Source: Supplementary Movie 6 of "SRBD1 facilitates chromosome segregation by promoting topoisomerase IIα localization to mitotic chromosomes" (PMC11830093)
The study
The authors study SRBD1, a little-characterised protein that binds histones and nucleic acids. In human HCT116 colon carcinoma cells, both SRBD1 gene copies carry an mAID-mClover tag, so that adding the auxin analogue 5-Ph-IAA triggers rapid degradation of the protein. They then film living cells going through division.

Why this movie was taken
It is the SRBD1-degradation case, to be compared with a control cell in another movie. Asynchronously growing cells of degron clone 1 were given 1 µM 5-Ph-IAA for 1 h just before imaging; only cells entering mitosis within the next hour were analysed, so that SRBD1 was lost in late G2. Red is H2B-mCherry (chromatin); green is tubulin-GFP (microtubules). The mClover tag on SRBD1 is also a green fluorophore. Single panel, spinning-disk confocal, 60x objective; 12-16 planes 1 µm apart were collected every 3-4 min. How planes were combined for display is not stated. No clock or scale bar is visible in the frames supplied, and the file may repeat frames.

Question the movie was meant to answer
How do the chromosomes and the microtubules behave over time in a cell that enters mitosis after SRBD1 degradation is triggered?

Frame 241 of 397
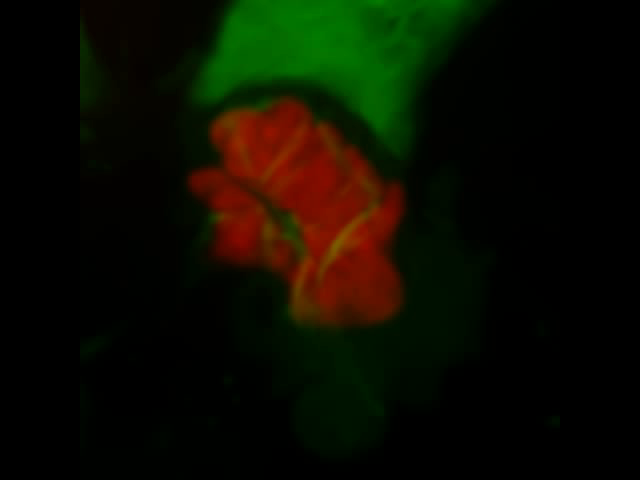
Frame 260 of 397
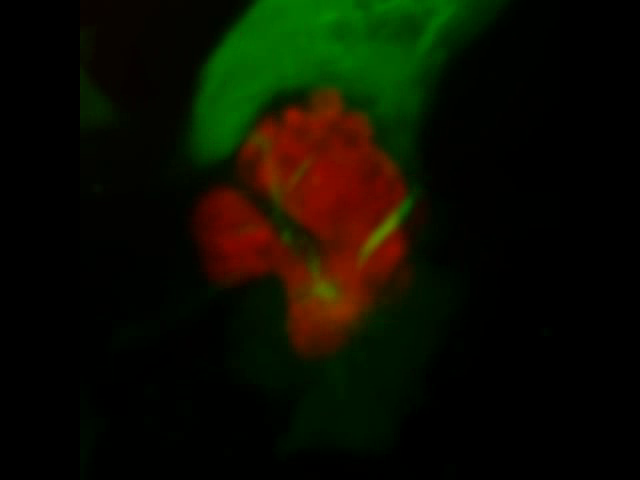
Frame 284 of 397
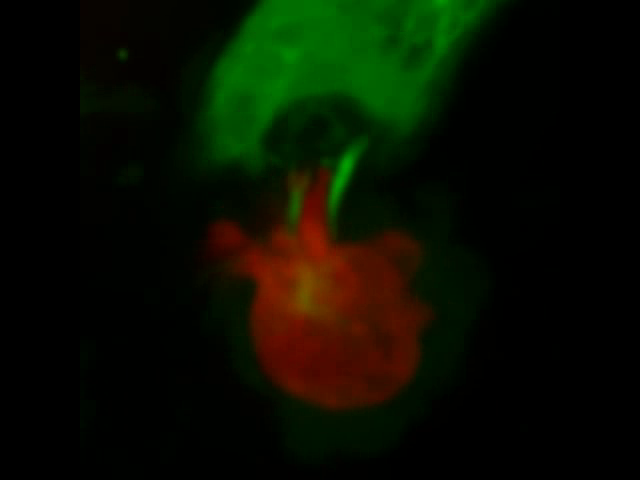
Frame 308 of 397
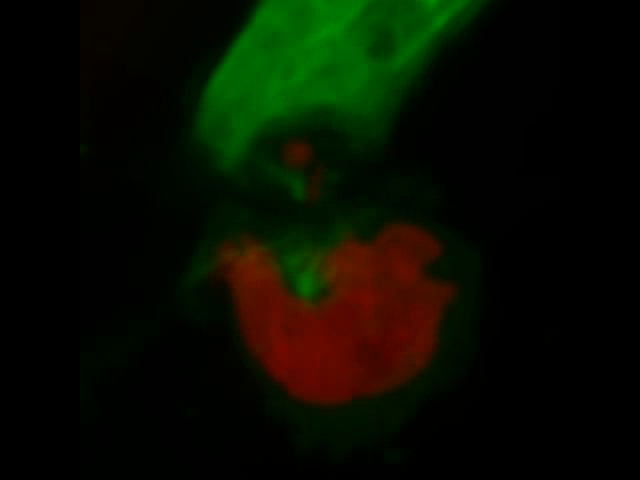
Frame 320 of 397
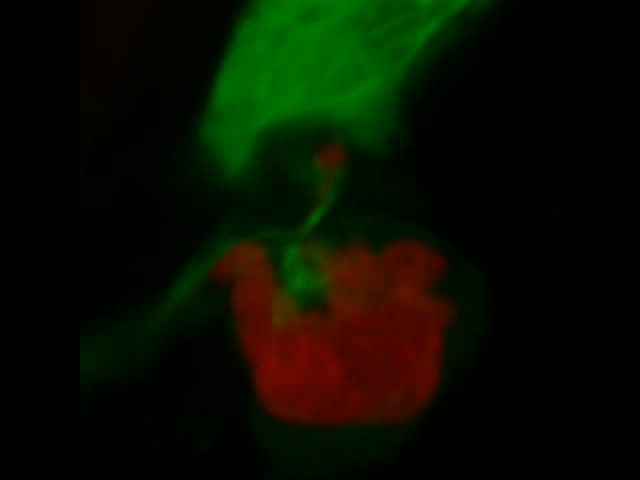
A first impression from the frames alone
Most of an undivided genome passes one way through a narrowing neck, from the larger mass into the smaller lobe. Seen: at 260-261 most H2B lies on the neighbour's side, with a smaller tail beyond the tubulin focus. By 272-284 the far lobe has swollen and smoothed while the near mass thins to a finger, and at 295 only scraps remain near the neighbour. Inference: connected chromatin was squeezed or pulled through a closing furrow instead of being cut. The reversal of which side holds the larger share argues against the smaller side simply being retracted. Contraction on the neighbour's side, swelling of the receiving nucleus, or pulling by microtubules at the neck could each drive it. This is a less familiar outcome than a cut bridge or furrow regression.

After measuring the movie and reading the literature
Undivided genome slips into one daughter cell
In one human cell that could not separate its chromosomes, the stuck DNA first sat mostly on one side of a narrow waist, then within about a quarter of an hour moved almost entirely to the other side, leaving a nearly DNA-free remnant behind.

What the movie cannot test comes first. There is no membrane, myosin or lamin marker and no 3D stack, so the furrow, the force and the true amount of DNA moved all remain unproven. The reversal of sides is seen in 1 of 5 SRBD1-degraded cells viewed.

Within that limit the observation is real. This cell tried and failed to separate its chromatids, then its chromatin narrowed at a waist. The film holds about 67 time points, each repeated six times, and the published stills of the same cell are stamped at multiples of three minutes. From frame 261 to 291, about 15 minutes, the share of projected H2B on the neighbour's side falls from 83% to 2% across a line that follows the neck. Fixed lines give smaller falls: 69 to 8%, 80 to 23% and 88 to 37%, because the neck also moves upward. The chromatin centroid moves 95 pixels, and sharpness is steady. The near mass thins to a finger while the far mass rounds up. Later a thin tubulin strand runs from a notch in the large nucleus to a small H2B fragment.

Several results limit the first reader's interpretation. Total projected H2B falls 22% during the transfer, so signal shares are not DNA shares. The receiving side was small only in chromatin; it already held extensive cytoplasm. A third lobe also retracts, so this is not a simple two-lobed exchange.

The best explanation is that cytokinesis continued around an undivided genome, which moved into the cytoplasm-rich half. Narrowing around microtubules and the later midbody-like strand favour it. Retraction of lobes without a furrow is the main competing account. Cortical contraction, nuclear expansion and microtubule pulling are possible forces; none was tested.

Other movies argue against generality. In Movie 9 a lobe holding about 31% of the signal retracts to 5%, but there the minority joins the majority. Movies 3, 4 and 8 form unequal or dumbbell masses. The one control opened divides normally.

The paper partly contains the event: Supplementary Fig. 6d shows most of the sequence in this cell, while the text mentions only collapse and decondensation and Fig. 4 does not score which side keeps the DNA. The nearest other paper opened links failed disjunction to aborted cytokinesis and binucleation. What remains new is the measured change of sides and its end state in one cell, a case of a known kind.

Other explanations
1. Nuclear re-expansion into open cytoplasm draws chromatin along (about 25% as main driver). For: the far mass becomes round and smooth. Against: swelling alone should not empty the near side, and the far mass keeps a mean red intensity of 74-80 while its area grows from about 7,000 to 31,800 px, although projection weakens this.
2. Microtubule pulling at the neck (about 15%). For: a bright focus with radiating microtubules. Against: the focus stays near the neck while chromatin passes well beyond it.
3. Rotation or depth change of a fixed mass (about 12%). For: 2D display, 22% loss of projected signal, and an upward-moving neck. Against: continuous thinning over six time points, flat sharpness, and an end state that lasts to frame 397.
4. No furrow: lobes or blebs simply retract around an undivided nucleus (about 20%). For: a third lobe and irregular protrusions; Movie 9 shows a lobe retracting. Against: the later tubulin strand to a separate H2B fragment.
5. Splice or display artefact (<2%). Against: regular time points, and the authors' stills show the same sequence.
Rivals 1 and 2 are alternative forces within the best explanation; 3 to 5 compete with it.

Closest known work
Nearest is the source itself, PMC11830093 (opened in passages): same cell and most of the sequence in stills. Left as new: the measured reversal of the chromatin share, the emptying of the near side, and the later tubulin strand, in one cell.
Nearest other paper opened, PMC4686863 (PICH and topo II; passages): non-disjunction or persistent DNA links with ICRF-193 lead to aborted cytokinesis and binucleation. Same kind of upstream defect; the outcome differs, as here chromatin moves to one side.
PMC8065111 (polar actin; passages): says unequal pressure between the two halves destabilises the furrow so that cytokinesis fails. A possible force, not tested here; the passages read do not describe undivided chromatin crossing a furrow.
PMC12528419 and PMC5633387 (abstracts only): chromatin bridges under tension, and harm from cytokinesis after yeast Top2 loss.
From memory and untested: older topo II inhibitor studies describing division around unseparated chromatin into one nucleated and one anucleate product, and anillin or polar-cortex perturbations moving cell contents through the furrow.

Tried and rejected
Stage drift: not supported by neighbour registration, though that test is weak vertically. Focus jump: sharpness flat. Automatic tracking of the tubulin focus jumped to the side bundle, so neck lines were placed by hand and backed by fixed lines, which gave smaller changes. An opening-based core fraction in Movie 9 was uninformative (0.88-0.98). The idea that reversal is a usual outcome of SRBD1 loss was rejected: 0 of 4 other degraded cells. Seven literature searches found no paper reporting this sequence; they cover titles and abstracts only.

